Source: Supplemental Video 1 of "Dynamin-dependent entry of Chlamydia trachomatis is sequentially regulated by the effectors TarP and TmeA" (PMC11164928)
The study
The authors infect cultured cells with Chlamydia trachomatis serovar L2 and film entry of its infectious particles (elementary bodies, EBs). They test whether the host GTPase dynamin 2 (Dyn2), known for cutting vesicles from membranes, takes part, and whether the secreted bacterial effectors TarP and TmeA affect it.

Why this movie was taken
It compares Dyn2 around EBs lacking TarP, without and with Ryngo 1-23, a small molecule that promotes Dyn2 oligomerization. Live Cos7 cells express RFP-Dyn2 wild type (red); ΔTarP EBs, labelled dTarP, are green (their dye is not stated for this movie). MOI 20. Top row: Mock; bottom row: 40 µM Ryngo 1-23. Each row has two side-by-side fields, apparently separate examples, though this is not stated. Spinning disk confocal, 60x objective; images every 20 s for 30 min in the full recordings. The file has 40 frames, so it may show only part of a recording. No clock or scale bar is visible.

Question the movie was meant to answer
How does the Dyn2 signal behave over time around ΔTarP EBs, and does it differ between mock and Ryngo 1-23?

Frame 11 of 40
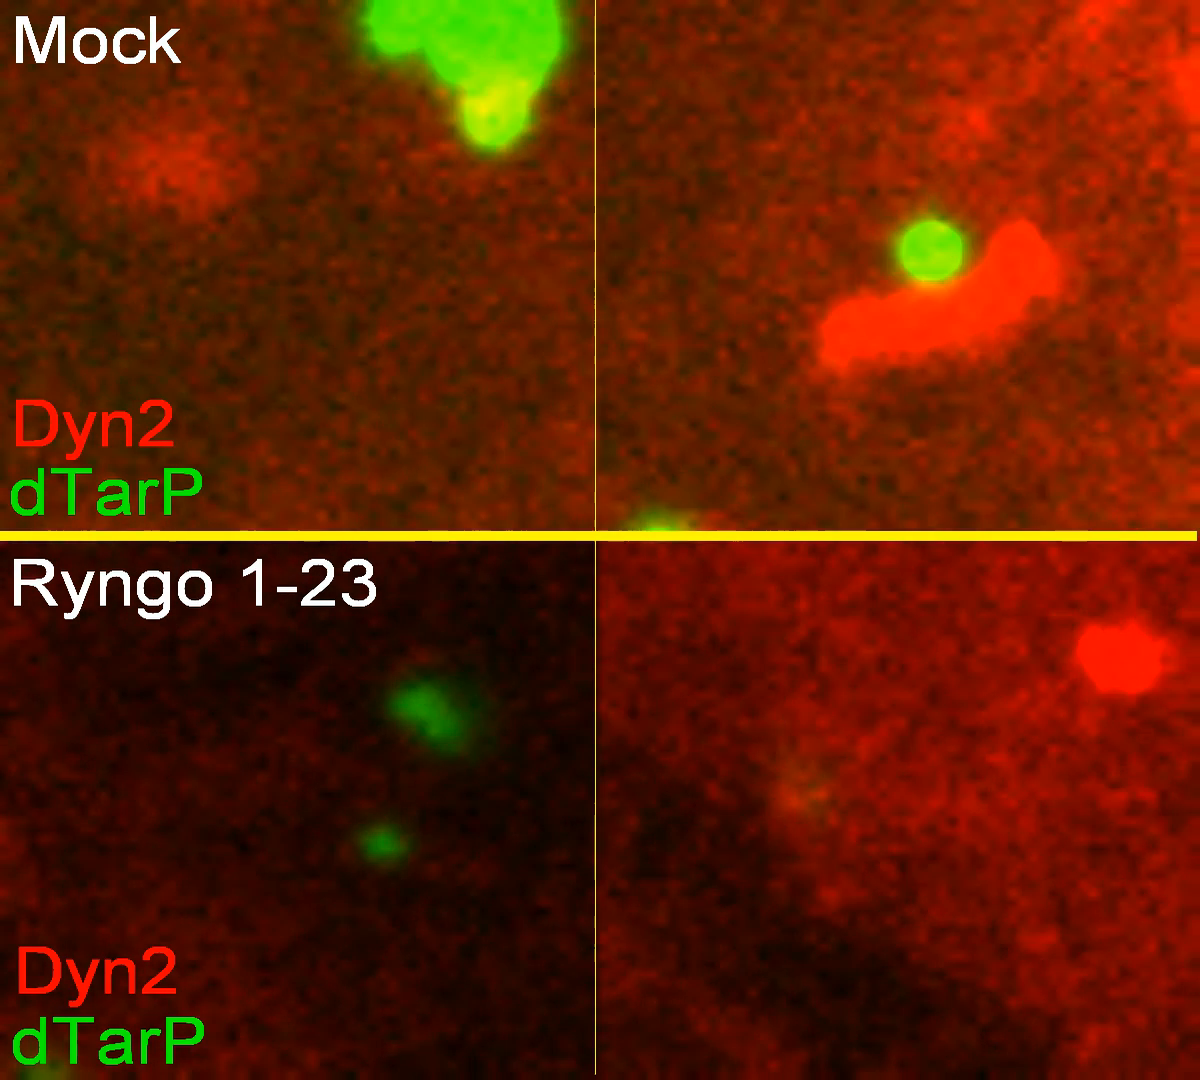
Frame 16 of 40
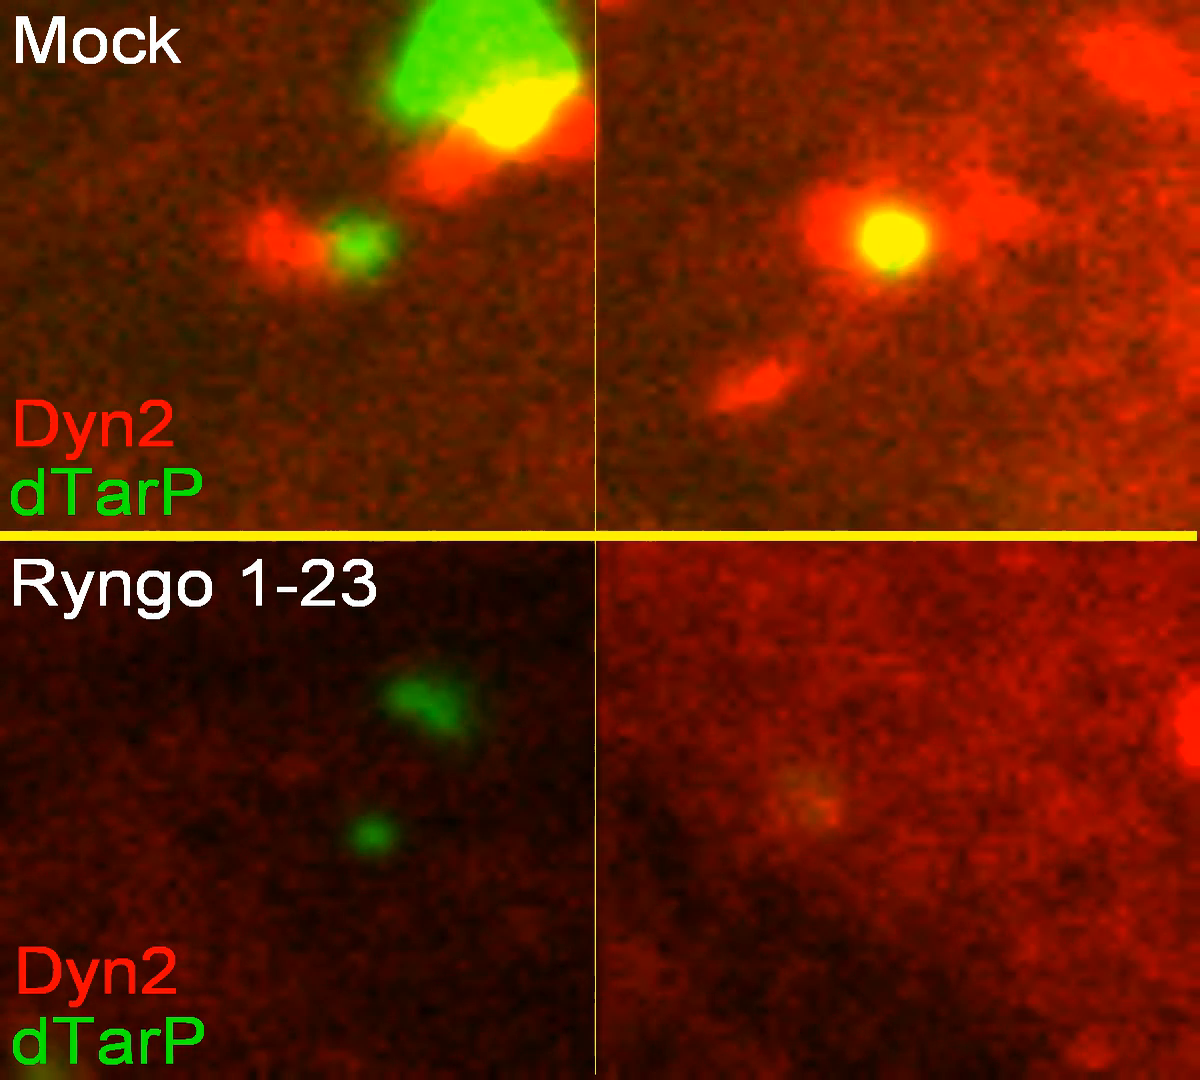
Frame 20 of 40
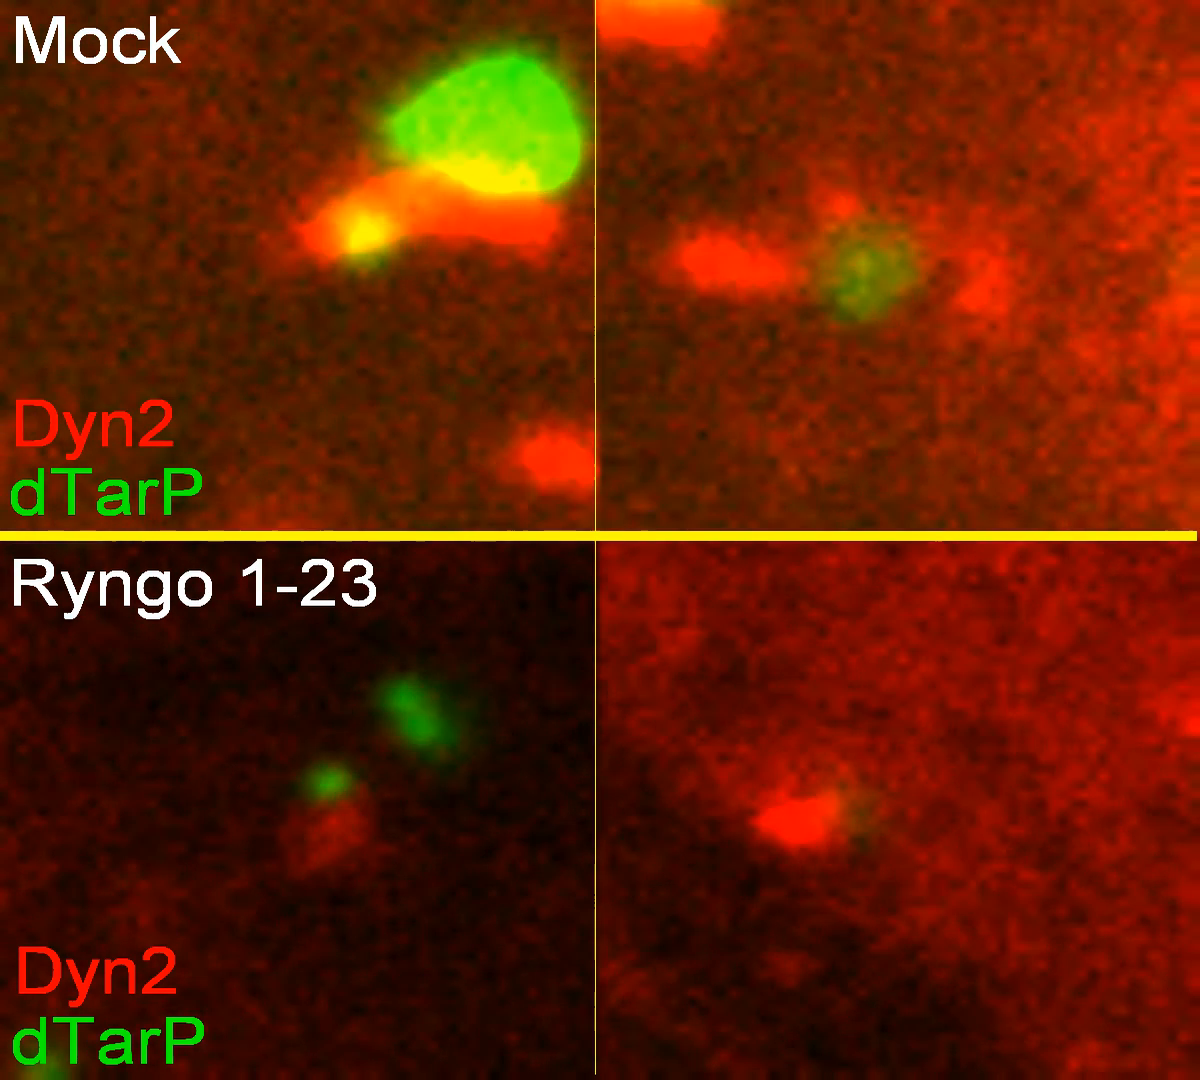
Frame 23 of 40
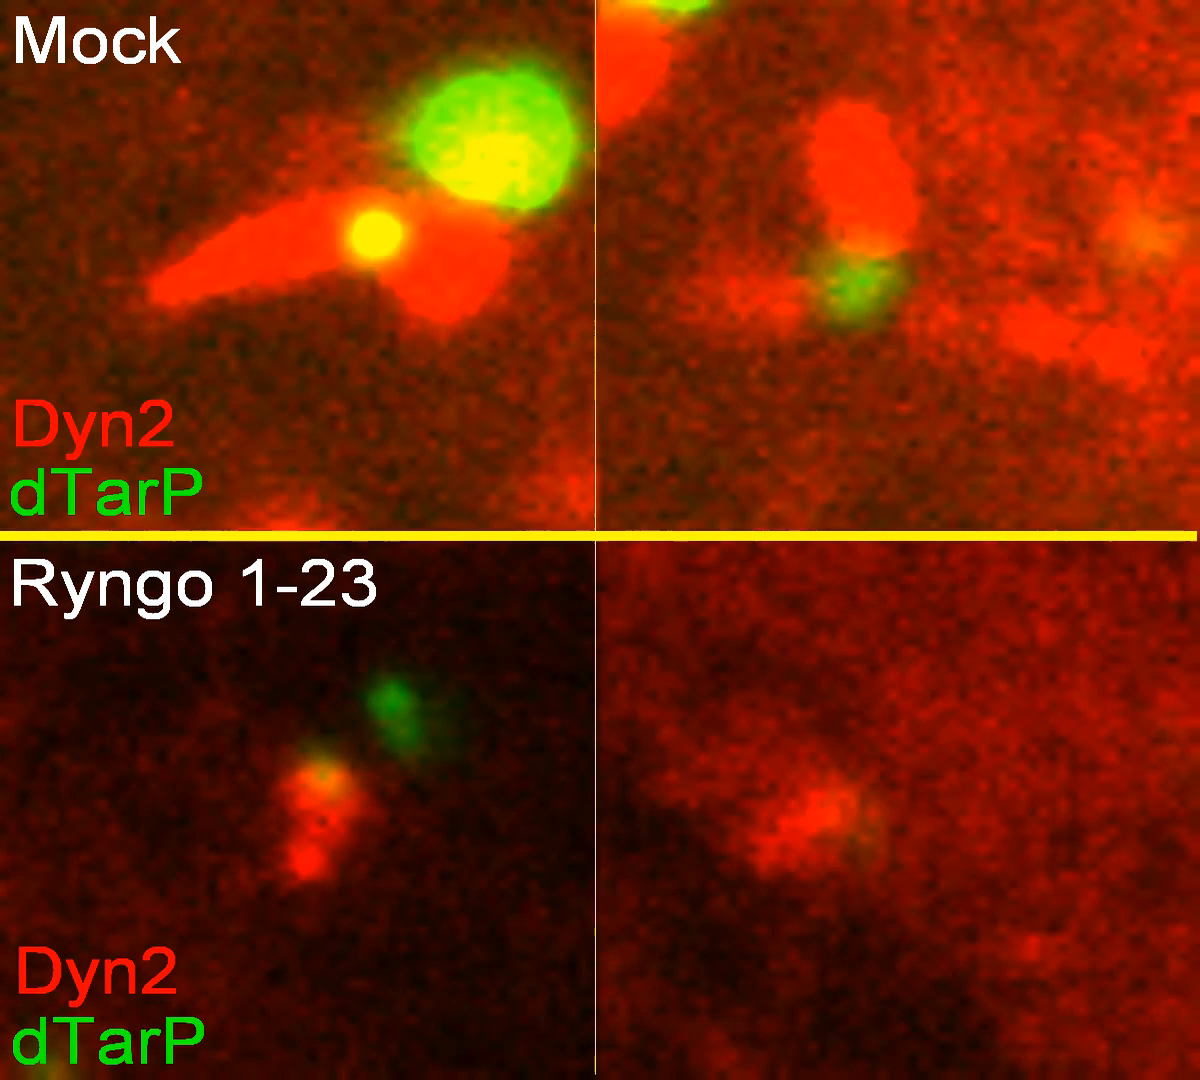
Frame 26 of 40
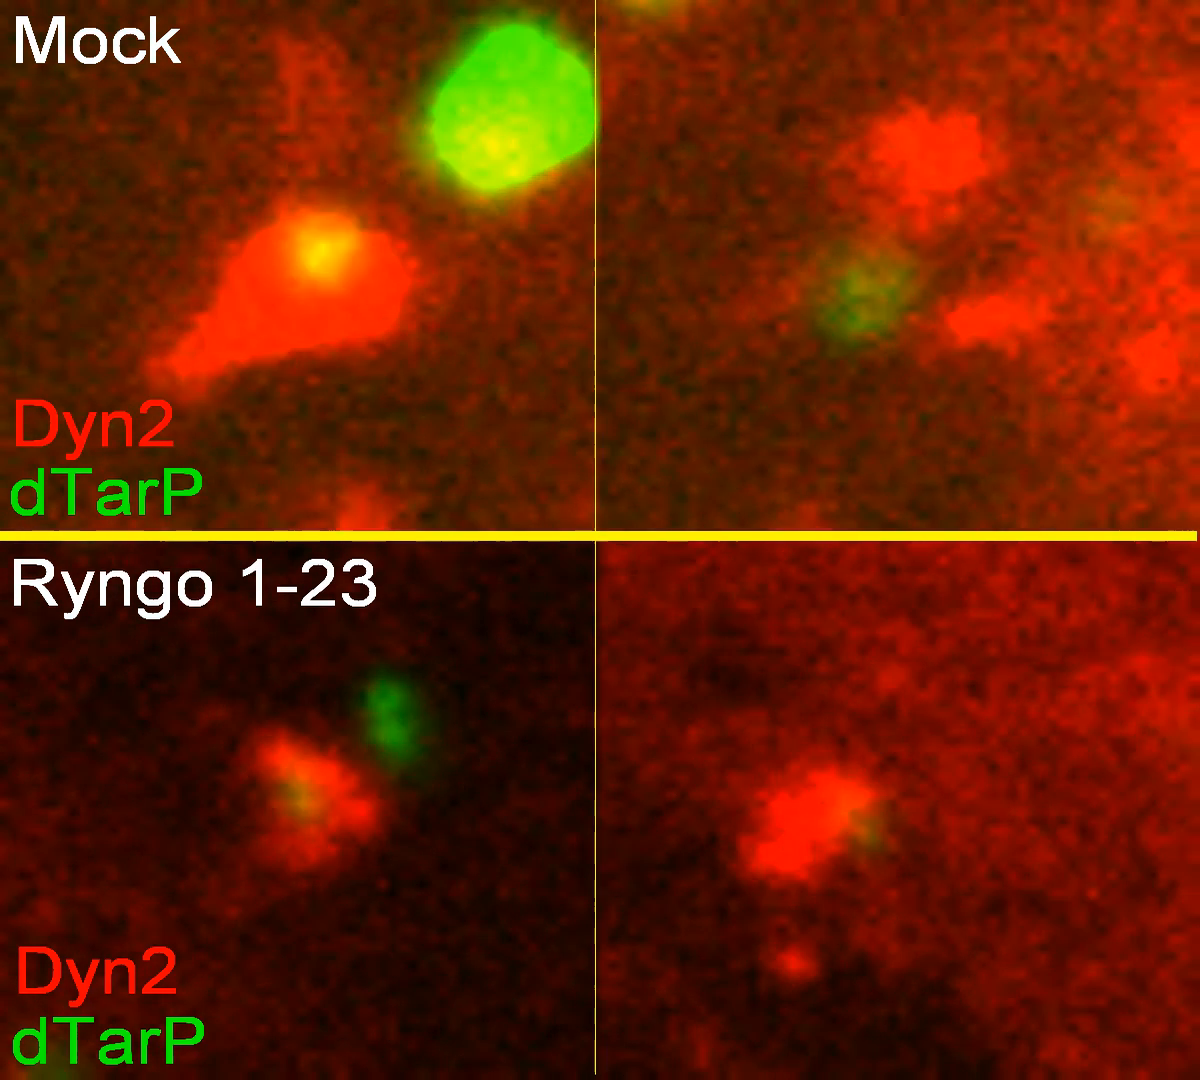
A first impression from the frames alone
Long-stationary treated EBs shift about one EB width just as Dyn2 appears on their trailing side. Seen: both EBs hold position for about ten frames (about 6-16). From 17 each shifts by roughly its own width, and the Dyn2 focus lies on the side it moved from, at or near its former contact site. The two EBs shift in different directions, which argues against simple stage drift. In the left field the neighbouring EB moves less and in another direction. Inference: actin or membrane remodelling may push or roll the EB while Dyn2 marks the original contact site. Alternatively the EB moves first and leaves a deformed membrane patch that attracts Dyn2. In the right field the EB is faint, so overlapping Dyn2 could shift its apparent centre.

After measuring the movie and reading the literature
Bacteria shift sideways as host proteins gather behind
In two of two drug-treated examples, a Chlamydia particle moved sideways in the same frame that the host protein dynamin 2 began to gather on the side it left, and most particles tracked in two companion movies also sped up when actin gathered; what causes the movement is untested.

The tests that would settle cause are missing: which comes first, movement or Dyn2, cannot be told at 20 s sampling; actin is not imaged in this movie; no shuffled-onset null was run; no other Dyn2 movie was tracked. One comparison speaks against generality: in this movie's mock row, 0 of 2 small ΔTarP particles show a clean step, by eye, while Dyn2-rich ruffles sweep over them.

What is seen is solid. In 2 of 2 Ryngo-treated ΔTarP fields the particle moves in the frame where Dyn2 first rises clearly. The left one, drifting about 4 px per frame, steps 27 px from frame 16 to 17 and reaches about 74 px, two widths, by frame 22. The right, faint one steps 39 px (0.7 width) against earlier steps of 12±6 px, then only creeps. Dyn2 lies on the side left behind. The first reader understated the left run and was half right about the neighbour, which also moves about 28 px leftward and turns. The step survives every bleed correction, including none. Directions are opposite, and background shift is zero where measured, though that measure lacked a positive control.

Companion actin movies of ΔTmeA and wild-type particles partly repeat it. Nine of ten events sped up at actin onset and all ten had actin on average on the trailing side; only five of ten showed an abrupt step, and one slowed. Over twelve events the median rise was 1.8-fold (p=0.005), with onsets chosen unblinded and alignment partly circular.

A one-sided actin structure that pushes, then encloses, the particle is my preferred reading (about 50%), but it is inference. TmeA remains in ΔTarP particles, and N-WASP and TOCA-1 support pedestal-like structures. A slip that leaves a Dyn2-attracting patch fits the right field, where Dyn2 stays put; the left, where Dyn2 follows, fits it less well. A Ryngo effect within ΔTarP is not excluded, since the drug replaces ruffles with local recruitment in this strain.

The paper plots such shifts without discussing them in the passages read: Fig. S4d for this very condition and Fig. 3e; the kymographs serve internalization timing. The nearest papers opened propose filopodial surfing (PMC5955597) and describe static pedestal-like structures (PMC12108077). What remains new is the timed coincidence: two particles with Dyn2, and a speed rise in nine of ten with actin. It is a new case of a known kind, of modest interest.

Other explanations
(1) EB moves first (diffusion, tether slip, microvillus or ruffle transport) and Dyn2 marks the membrane left: about 25%. For: right-field Dyn2 stays near the old site. Against: left Dyn2 follows the EB. (2) Membrane or cell flow carries EB and patch: about 10%. For: the left neighbour also moves left. Against: about 70 px remains relative to it. (3) Drift, focus, bleed, chromatic offset, splice: about 5%. Against: opposite directions, zero measured shift, bleed tests, no duplicated frames, offset directions differ among EBs. The shared frame 17 may be editorial alignment (inference; stated for Videos 2 and 3, not 1). (4) Ryngo-dependent in ΔTarP: NOT excluded. Clean steps are 2 of 2 with Ryngo and 0 of 2 in mock by eye; Ryngo changes ΔTarP from ruffles to local Dyn2 recruitment. Speeding up in mock ΔTmeA and wild-type actin events (5 of 6) shows only that the drug is not needed in those strains. About 10%.

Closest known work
PMC11164928 (source, opened): same events; shifts visible in kymographs, not analysed in passages read. Nearest other papers: PMC5955597 (opened by keyword) proposes filopodial capture and surfing of EBs, with live SNX9 puncta at EBs near ruffles; no step timed to recruitment in passages read. PMC12108077 (opened by keyword): TmeA/N-WASP/TOCA-1 pedestal-like structures by electron microscopy; calls for live imaging, cites EHEC actin-based surface motility and Dyn2 in EPEC pedestals. Left as new: only the measured coincidence of a lateral EB step with one-sided Dyn2 onset (2 EBs), and a speed rise at actin onset (9 of 10). PMC3236215 (abstract only): Dyn2 depletion shortens and slows Listeria comets. PMC7526919, PMC7845632 (abstracts only): TmeA activates N-WASP.

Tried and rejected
First right-field tracking with bleed factor 0.18 was rechecked at 0-0.18. First Video 2 starting points were wrong and some locked onto text; redone. Three Video 3 Ryngo EBs were excluded because actin was beside them from the start. Mock ΔTarP EBs judged by eye only, 0 of 2 clean steps. Results against: v3 mock3 slowed; onset step about equal to or below earlier steps in v2 mock1, v2 mock3, v3 mock1 and v3 mock3, and only 1.5-fold in v2 ry3; weak alignment in v2 mock1 (0.39), v2 mock3 (0.55), v3 mock3 (0.56); right EB mean speed hardly rose. Not run (no calls left): shuffled-onset null, tracking of mock ΔTarP, tracking of Dyn2 in Video 4. Cannot be run on these files: faster sampling, actin together with Dyn2 here, Arp2/3 inhibition.

